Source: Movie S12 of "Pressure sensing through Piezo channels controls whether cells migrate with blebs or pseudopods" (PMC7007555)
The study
The authors use a "cell squasher", a plunger pressing on an agarose overlay, to apply defined uniaxial loads to Dictyostelium amoebae migrating under the agarose on glass, usually towards cyclic AMP. They ask how cells detect load and whether it alters the way they move.

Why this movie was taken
It appears to belong to a set (Movies S9-S12) testing mutants lacking candidate mechanosensitive or calcium channels. The cell is probably either a triple mutant (MscS, MclN, TrpP) or a double mutant (IplA, TrpP); which one is not stated. Green is most likely a fluorescent F-actin reporter, as in most of the paper's experiments, but this is not confirmed for this file. Single panel; the printed label reads "No load" in the first frame and "400 Pa load" in the last. The overlay is probably 0.5% agarose. Scale bar 20 µm. No clock is printed and the frame interval is not given.

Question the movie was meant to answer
How do this mutant cell's shape, movement and surface projections compare without load and under 400 Pa?

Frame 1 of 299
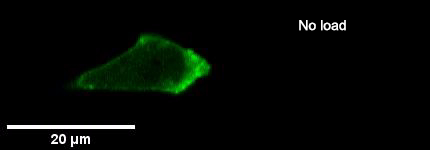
This Dictyostelium amoeba is polarised, with what is most likely F-actin concentrated at one end, where a blunt, ruffled pseudopod appears to be forming. A thinner actin cortex outlines the rest of the body, which tapers to a narrow end that is probably the tail, so the cell is about 22 µm long and 9 µm across. The dim interior is cytoplasm with little filamentous actin. A single frame cannot prove the direction of travel, but this layout fits a cell advancing actin-first.

In such amoebae, Arp2/3-driven polymerisation pushes pseudopods out, while myosin II contracts the cortex at the rear and raises internal pressure. That pressure can also drive blebs, in which membrane tears off the cortex, balloons out and then builds a new cortex beneath it, often leaving the old one behind as an actin scar. Other work shows that stiffer overlays shift Dictyostelium from pseudopods towards blebs.

The experiment will press this cell to 400 Pa to ask whether a mutant lacking candidate mechanosensitive or calcium channels still changes how it moves. If it does, those channels are not essential for sensing load. For now, without added load, the cell shows no clear bleb or actin scar, so its leading projection is probably polymerisation-driven.

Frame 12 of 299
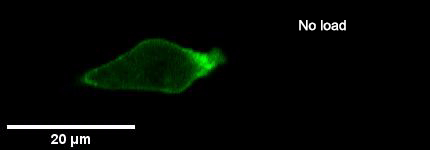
The amoeba is now clearly crawling actin-first, which supports the front and tail assigned earlier: its leading tip advances about 2.4 µm and its tapered rear follows by roughly 1-2 µm. It is also concentrating its protrusive effort. The F-actin that spread across a broad front thins along one flank and at a small cortical corner on the body, both of which round off, while it stays dense in one narrowing pseudopod. Local Arp2/3-driven assembly there, with disassembly at the flank, would explain this; limited actin or regulators shared between competing sites may help one protrusion win.

From about frame 7, the pseudopod extends a small, dimmer lobe ahead of the dense actin. It could be a small bleb with little cortex yet, but it enlarges gradually over several frames and has no separate arc-like scar behind it, so a thin, actin-poorer extension of the pseudopod seems more likely. The unknown frame interval leaves this open.

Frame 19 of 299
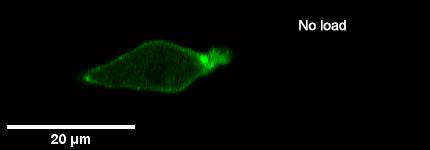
The amoeba is building up its small front lobe into an actin-filled pseudopod while the cell body barely moves. The lobe extends by only about 0.8 µm, roughly half the earlier advance per frame, but widens into a blunt end as F-actin signal rises through its whole area. A fresh bleb would start actin-poor and regain a cortex mainly at its rim, so this gradual filling strengthens the reading of a polymerisation-driven extension.

Behind the lobe, the dense actin shrinks from a broad wedge to a compact focus at its narrow base, and the adjoining flanks thin. Probably the older network is disassembling or being contracted while new assembly shifts forward. A bleb scar remains a weaker alternative, since the focus is a clump rather than a detached arc.

At the rear, the tail narrows from a rounded end to a point with a small actin-rich tip, consistent with myosin II contraction, though myosin is not labelled here.

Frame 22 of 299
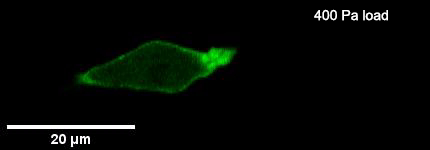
The load is now on, according to the label from frame 20, but the amoeba keeps its polarised shape and shows no bleb or detached actin scar in these first three frames. Its middle is no wider, so any flattening is too small to see in this plane. Load may also reach the cell gradually through the agarose.

At the front, F-actin signal fades through the lobe in frames 20-21 while the compact focus at its base persists; in frame 22 the whole pseudopod becomes densely filled and its tip reaches about 1 µm farther. New polymerisation could contribute, but the cortex sharpens at the same moment, so refocusing as the overlay is pressed probably explains part of this. The tail also appears about 1 µm longer, opposite to the direction of travel, which fits slight squeezing outward or a shifted optical plane better than crawling.

So the cell remains in pseudopod mode, and this is too early to judge whether the mutant senses load.

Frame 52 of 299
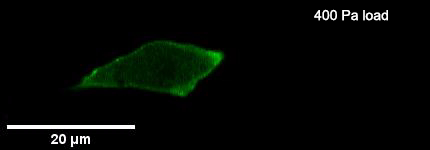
The amoeba has stalled under load and is dismantling its pseudopod instead of advancing it. The tip holds through about frame 32, then retreats roughly 2 µm by frame 52, while the dense F-actin shrinks to a small cap. The narrow neck broadens and the pseudopod merges into the body, so its network is probably disassembling, with membrane tension or cortical contraction drawing it back. The tail hardly follows, and its flank becomes slightly crinkled with small actin-rich spots, perhaps from local contraction.

From frame 50, the cell starts a second actin-rich corner on the opposite side of its front. The corner grows by about 1 µm² per frame and is more actin-rich than the cytoplasm from the first frame, with no bare dome and no arc behind it at any step. New polymerisation therefore explains it better than a bleb.

No detached actin scar appears, and the body has barely widened apart from the new corner. Load may have halted the first pseudopod, but unloaded amoebae also abandon pseudopods and start others, so pressure sensing remains unproven.

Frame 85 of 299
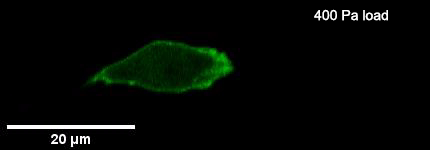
The amoeba abandons its actin-rich corners and restarts its front with two blebs, one just after the other. By frames 57-69 the old pseudopod has shrunk to a thin spike, the second corner brightens, then fades without advancing, and a third actin patch on the far flank, begun at about frame 55, also goes nowhere. At frames 73-74 a smooth, actin-poor dome about 1.5 µm deep bulges beside the spike, with a continuous F-actin arc behind it. That is the scar expected when pressure peels membrane off the cortex. A new F-actin rim is present by frame 75, and by 79 the dome is largely filled and the scar has faded.

At frames 79-80 the flank next to this bleb lifts as a second, shallower lens, no brighter than cytoplasm, again with the old cortex left inside it. It regains a rim by 82 and is densely filled by 85. Each bleb gains about 1.6-1.8 µm² in its first full frame, roughly twice the rate at which the unloaded pseudopod grew.

By frame 85 the front is broad, ragged and actin-rich, its tip about 2.5 µm beyond the first dome's initial edge, probably through polymerisation inside the refilled blebs. The tail follows by 1-2 µm, so crawling has resumed.

This mutant can therefore bleb under load. Two neighbouring blebs, long after loading, do not show that load caused them.

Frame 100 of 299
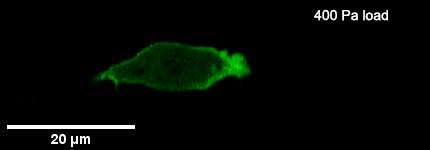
The amoeba has gone back to a pseudopod, and under 400 Pa it concentrates its front into one actin-dense knob. The tip advances steadily by about 2.6 µm, first as a narrow point and then, from about frame 93, widening to nearly 4 µm ahead of a slight neck. F-actin fills this projection throughout, which gains well under 1 µm² per frame, with no sudden actin-poor dome or new arc behind it. Arp2/3-driven polymerisation is therefore a better explanation than repeated blebbing, even for its lumpy edge.

The actin-rich flanks thin as the knob fills, especially the corner opposite the notch, which again suggests that one protrusion wins while its neighbours disassemble. The tail follows by 1-2 µm, and at frame 100 it bears a thin side spike, probably a retraction fibre still attached to the glass.

Load therefore has not locked this mutant into blebbing: no further bleb follows the pair at the front's restart, and polymerisation can still advance the cell.

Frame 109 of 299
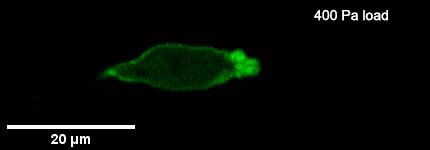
The amoeba keeps crawling under 400 Pa by extending a new lobe from its actin-rich knob. The tip advances steadily, about 1.6 µm in all. From about frame 103 the forward part of the knob pushes ahead, and by frame 109 a cleft separates it from a dense, rounded lobe left behind on one side. The new lobe starts slightly dimmer but contains F-actin throughout. With no sudden actin-poor dome and no arc-like scar, polymerisation again fits better than blebbing. The dense lobe behind is probably older network that growth has bypassed, although it could still compete as a second protrusion site.

The dim cytoplasm moves up toward the base of the knob while the opposite shoulder smooths, so the body is following its front. The tail advances roughly 1 µm, and its side spike is gone by frame 103, consistent with a retraction fibre detaching or being drawn in. Just ahead of the tail sits a dark, round compartment about 1 µm² in section, where the label is excluded; its place at the rear would suit a contractile vacuole.

This extends the run of pseudopod-driven movement since the two blebs, so any shift toward blebbing in this mutant is not sustained so far.

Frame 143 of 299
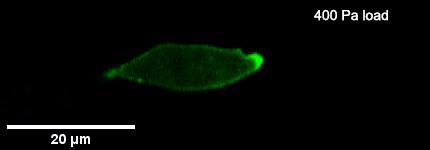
The amoeba has almost stalled again under load and is dismantling most of its actin-rich front. Its tip gains only about 0.5 µm over 34 frames, against 1.6 µm in the previous nine. The bypassed side lobe loses the competition, shrinking to a faint corner by frame 132. The leading knob, packed with F-actin through frame 126, thins to a crescent as cytoplasm enters its base. Probably the older network is disassembling from behind while assembly persists at the leading membrane, shifted slightly toward the lost lobe's side. The sharp line at the knob's base around frame 115 is the inner edge of this dense network and not a bleb scar, because the knob stays filled at every step.

The concave rear flanks straighten as the body tapers into a small tail knob. Beside it, the dark round compartment swells from about 1 to 2.2 µm² in section by frame 133, then shrinks and vanishes between 139 and 142 without any change of focus. Slow filling followed by abrupt collapse is how a contractile vacuole behaves, and in other Dictyostelium work this organelle gathers at the rear of migrating cells (PMC9344532). It is therefore probably the cell's water pump, still working under load.

Load still produces no sustained blebbing here.

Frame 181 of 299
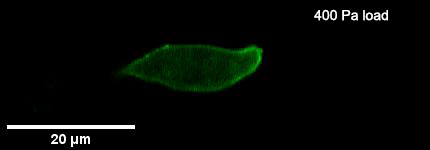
The amoeba has stopped advancing and is shortening from behind, while its last dense actin cap opens into a thin cortex. Its tip stays within about 0.5 µm, yet the tail tapers and draws in by roughly 2.5-3 µm without the body widening. Rear contraction, probably by myosin II, seems to be outpacing protrusion, although the fading tail knob may partly have left the plane.

Between frames 149 and 160, the front swings toward the lost lobe's side and its F-actin becomes a shell with a dim core and a patch at its base. The leading rim stays actin-rich at every step and no bare dome appears, so this is network remodelling and not a bleb: the dense cap is hollowed out from behind, and cytoplasm fills the region by frame 168.

The opposite flank gains F-actin from about frame 157, forms a slight corner by 158-162, then spreads and fades: probably an aborted protrusion or local contraction. This mutant's movement under load remains intermittent, without sustained blebbing.

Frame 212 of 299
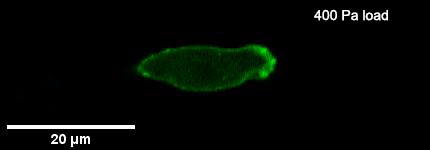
The amoeba restarts its front under load and crawls again, advancing its tip about 2.2 µm as its tail follows by roughly 2 µm. The restart is a pseudopod: F-actin first thickens at the smooth leading cortex at frame 183, and a lobe then pushes out by 184-186, more actin-rich than the cytoplasm as it forms. An oblique F-actin band marks the old contour across its base, but the lobe in front of it is almost as dense and grows by under 1 µm² per frame. That fits assembly building outward from the cortex better than membrane peeling off it.

The lobe fills by 191, then becomes a crescent and a narrow point as the advance slows. A flank patch appears at 187-188, strengthens to about 197 and fades without protruding, probably another losing site. By 212 the concave sides of the point round out through steady, actin-filled growth, leaving two dense foci.

Near the tail, the dark round compartment returns from about 184, grows to about 1.4 µm² by 204 and is gone at 210. This second cycle of filling and collapse strengthens the contractile-vacuole reading. Front renewal therefore continues in this mutant without a visible bleb.

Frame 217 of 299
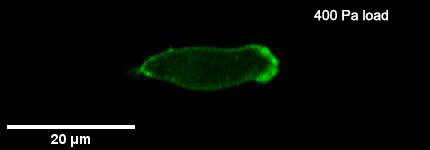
The amoeba is widening its front sideways by what looks like steady F-actin assembly, while crawling forward only slightly. The focus on one side of the tip grows from a compact spot into a thick band, pushing that side of the front out by about 0.6 µm, whereas the tip gains only about 0.4 µm and the opposite focus hardly moves. The growing edge stays filled with F-actin in every frame, with no bare dome and no arc left behind, so lateral assembly explains it. The notch behind it becomes shallower as the body fills in, probably as cytoplasm flows forward.

The rear barely moves, creeping forward by no more than about 0.2 µm, and from frame 215 the tail trails a faint wisp. This is probably a retraction fibre or thin tail membrane still stuck to the glass, brought into view by a slight change of plane. A rear held by such attachments while the front pushes on would be under increasing strain.

Under 400 Pa this mutant is still using actin-driven protrusion, now spread across a broad cap.

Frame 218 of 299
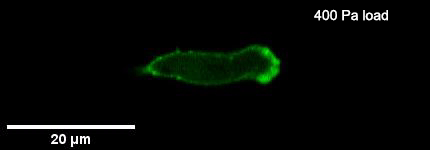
The amoeba abruptly pulls its rear forward and narrows its body while its front holds almost still. In one frame the tail moves about 1 µm, several times its total over frames 212-217, and the actin-rich spots on both rear flanks shift by nearly the same amount. The rear cortex therefore seems to have moved as a unit, which favours real retraction, probably myosin II contraction after an adhesion let go, over a purely optical change.

The mid-body also thins by about 1.7 µm, a waist forms behind the front, and the cell's area in the plane drops by about 17%. The front barely enlarges, so the lost cross-section has probably gone into height. A plane shift or a brief easing of load could contribute, although the label still reads 400 Pa. The actin cap keeps nearly the same pattern, arguing against a long gap in recording.

Such contraction should raise internal pressure, yet no bleb or scar appears in this frame. The longer flank spike is probably a retraction fibre.

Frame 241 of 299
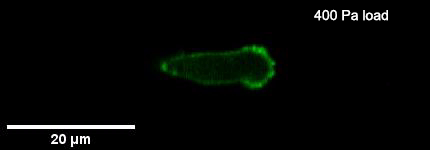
The amoeba finishes drawing in its tail, then its front stalls and gives ground. The rear moves up about 2 µm, nearly all by frame 229. Its trailing wisp shortens, then largely drops out around frames 229-230 as the view of the tail changes, so the fibre may have let go, been absorbed or simply left the plane. The mid-body stays as narrow as at frame 218, so that narrowing was no brief flicker, although a lasting change of plane could account for part of it.

At the front, two short, pointed, F-actin-filled spikes hold from frame 222 to 237 but add only about 0.5 µm. They are probably filopodia-like bundles, or ridges left where the membrane between them lagged; their shape argues against blebs. By 241 they have collapsed to nubs and the tip has retreated about 1.5 µm. The thick actin band opens into a thin shell with actin-rich shoulders, probably through network disassembly as cytoplasm fills the head, although a plane shift may contribute.

Now about 18 µm long, the cell shows no bare dome or detached scar, so contraction under load has not produced a visible bleb.

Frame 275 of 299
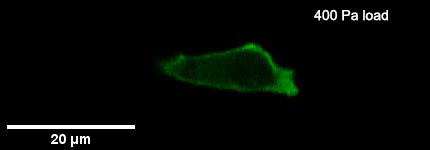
The amoeba ends its stall with a probable bleb and then enlarges it as an actin-filled pseudopod. Until frame 261 the tip gains nothing while the thick actin shoulders thin. At 262 a tiny point appears, and in the next frame a lobe of about 4.6 µm² has lifted off the front, the fastest expansion yet, with the old cortex still crossing its base as a continuous, brighter F-actin arc. At 264-265 a dimmer gap separates that arc from a new F-actin rim about 2 µm ahead. This is the pattern of a bleb and its scar, although the lobe is not as bare as the dome at frame 74, so a very fast, thin pseudopod is a weaker alternative.

By 268-269 the arc has merged into dense actin, and by 275 the tip has gained another 2-2.5 µm, ending in two corners. That slower, filled growth favours Arp2/3-driven assembly. The opposite shoulder merely rounds into an actin-rich hump.

At 254 the tail outline jumps back by over 1 µm and its spikes reappear in a single step, so the plane has probably moved nearer the glass; from 258 the tail then follows the front by about 1.5 µm. The dark rear compartment is visible again from about 255 and is gone by 275, a third disappearance. Under load, this mutant can still renew its front.

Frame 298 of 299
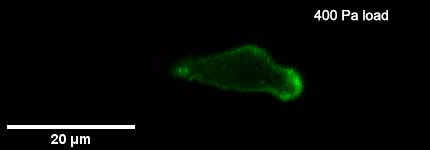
The amoeba consolidates its two-cornered front into one rounded pseudopod while its rear creeps forward. Through frame 287 the tip barely advances while F-actin concentrates at the leading corner and the neighbouring corner shrinks, another case of one site winning. Between 287 and 290 the notch fills out into a smooth convex lobe. Dense F-actin spreads through it frame by frame, adding only about 0.6 µm² each time with no bare dome, so local assembly explains it better than a bleb. By 293 cytoplasm has opened its core, leaving a dense crescent at the leading membrane, probably as older network disassembles behind new growth.

The tip gains only about 0.6 µm, whereas the tail draws in by about 1.2 µm up to frame 293, consistent with myosin II contraction. From 295 the whole cell dims and blurs, so its further apparent shortening and the isolated tail spots probably reflect a changed plane.

Over the movie, this mutant under load shows two clear blebs and one probable one, among mostly actin-filled pseudopods. Only 19 unloaded frames of one cell precede this, so they cannot settle whether the missing channels are needed to sense load.

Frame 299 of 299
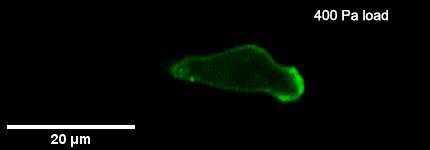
The amoeba barely moves in this last step: its tip gains at most about 0.2 µm, and its tail has not advanced. Its F-actin now forms a narrower, brighter crescent along the leading membrane, with a second dense patch at the trailing corner of the same pseudopod and a dim, cytoplasm-filled core between them. This fits the earlier reading of assembly at the membrane with older network disassembling behind. However, the cortex sharpens around the whole cell at once, so better focus probably explains much of the change.

The tail now shows a thin cortical outline around a rounded end, with only small spots inside, so the rear cortex is intact and the isolated spots of the blurred frames were part of it.

No bare dome or detached scar appears. The movie ends with this mutant still polarised under 400 Pa and led by an actin-filled pseudopod.

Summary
This Dictyostelium amoeba crawls by assembling F-actin (the probable label) at its front and drawing in its rear, probably through myosin II. Unloaded (frames 1-19), it narrows a broad front into one pseudopod and advances about 3 µm. Load is labelled from frame 20. The cell then stalls, and by frame 52 its pseudopod has retreated about 2 µm. At frames 73-74 an actin-poor dome bulges ahead of an F-actin arc, and at 79-80 a second, shallower one lifts beside it: two clear blebs, both refilled with F-actin within about six frames. Actin-filled pseudopods then drive the front through frames 85-109, followed by a stall and rear shortening of 2.5-3 µm (109-181). The next restart (181-212) is a pseudopod, filled from its first appearance. The rear pulls forward abruptly (217-218) and the front gives ground by frame 241. A third, probable bleb at 262-265 starts the last advance, which continues as a filled pseudopod. By frame 299 the cell has travelled about 15 µm, remains polarised and is roughly its original length. Times are frame numbers because the frame interval is unknown.

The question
The movie answers this partly. Under 400 Pa the mutant stays elongated and polarised, with no obvious lasting flattening: its area rises only about 5% after loading and is later smaller than at the start. Net tip advance falls from roughly 0.19 to 0.04 µm per frame, if the interval is constant, but this exaggerates the change, because the unloaded stretch catches one extending pseudopod. The whole cell slows less, from about 0.09 to 0.05 µm per frame, and its tip regains the unloaded rate at 74-109 and after 260, between stalls (20-52, 109-181, 218-261). Projections remain mostly actin-filled pseudopods, with two clear blebs and one probable one, all under load. At that frequency fewer than one would be expected in 19 unloaded frames, so seeing none there means little. Blebbing is sparse: another cell filmed under 400 Pa in the same study (Movie S11) carries blebs in most frames. Whether that difference reflects genotype is unknown. With the genotype uncertain and no matched wild-type cell here, the movie cannot show whether these channels are needed for load sensing.

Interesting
First, competing actin-rich sites repeatedly resolve into one (frames 12, 100, 132, 287). Shared, limiting actin regulators or membrane tension could explain this. I am confident of the pattern, but not of its cause. Imaging Arp2/3 or SCAR with F-actin, and partially inhibiting Arp2/3, would test it.

Second, the rear jumps forward by about 1 µm and the body narrows at frames 217-218, cutting its area by about 17%, yet no bleb follows for over 40 frames. Strong membrane-cortex attachment, or volume displaced into height, could absorb the pressure. I am moderately sure the contraction is real, since the rear cortex moves as a unit and the area only partly recovers when the plane later shifts nearer the glass. Volumetric imaging with labelled myosin II would test this. Weakening membrane-cortex links by removing talin A is a less simple test, because such cells make smaller and fewer blebs, apparently by losing pressure (PMC12699424).

Third, a dark round compartment near the tail swells and vanishes three times: gone by 142 after growing to about 2.2 µm² in section, gone at 210 after reaching about 1.4 µm², and gone by 275. The intervals, about 65-70 frames, are similar, and the first two collapses come without any change of focus, so I am fairly confident that it is a contractile vacuole, which other work places at the rear of migrating cells (PMC9344532). It appears to keep filling and emptying under load. A vacuole marker such as dajumin-GFP, imaged with and without load, would show whether load changes its cycle.

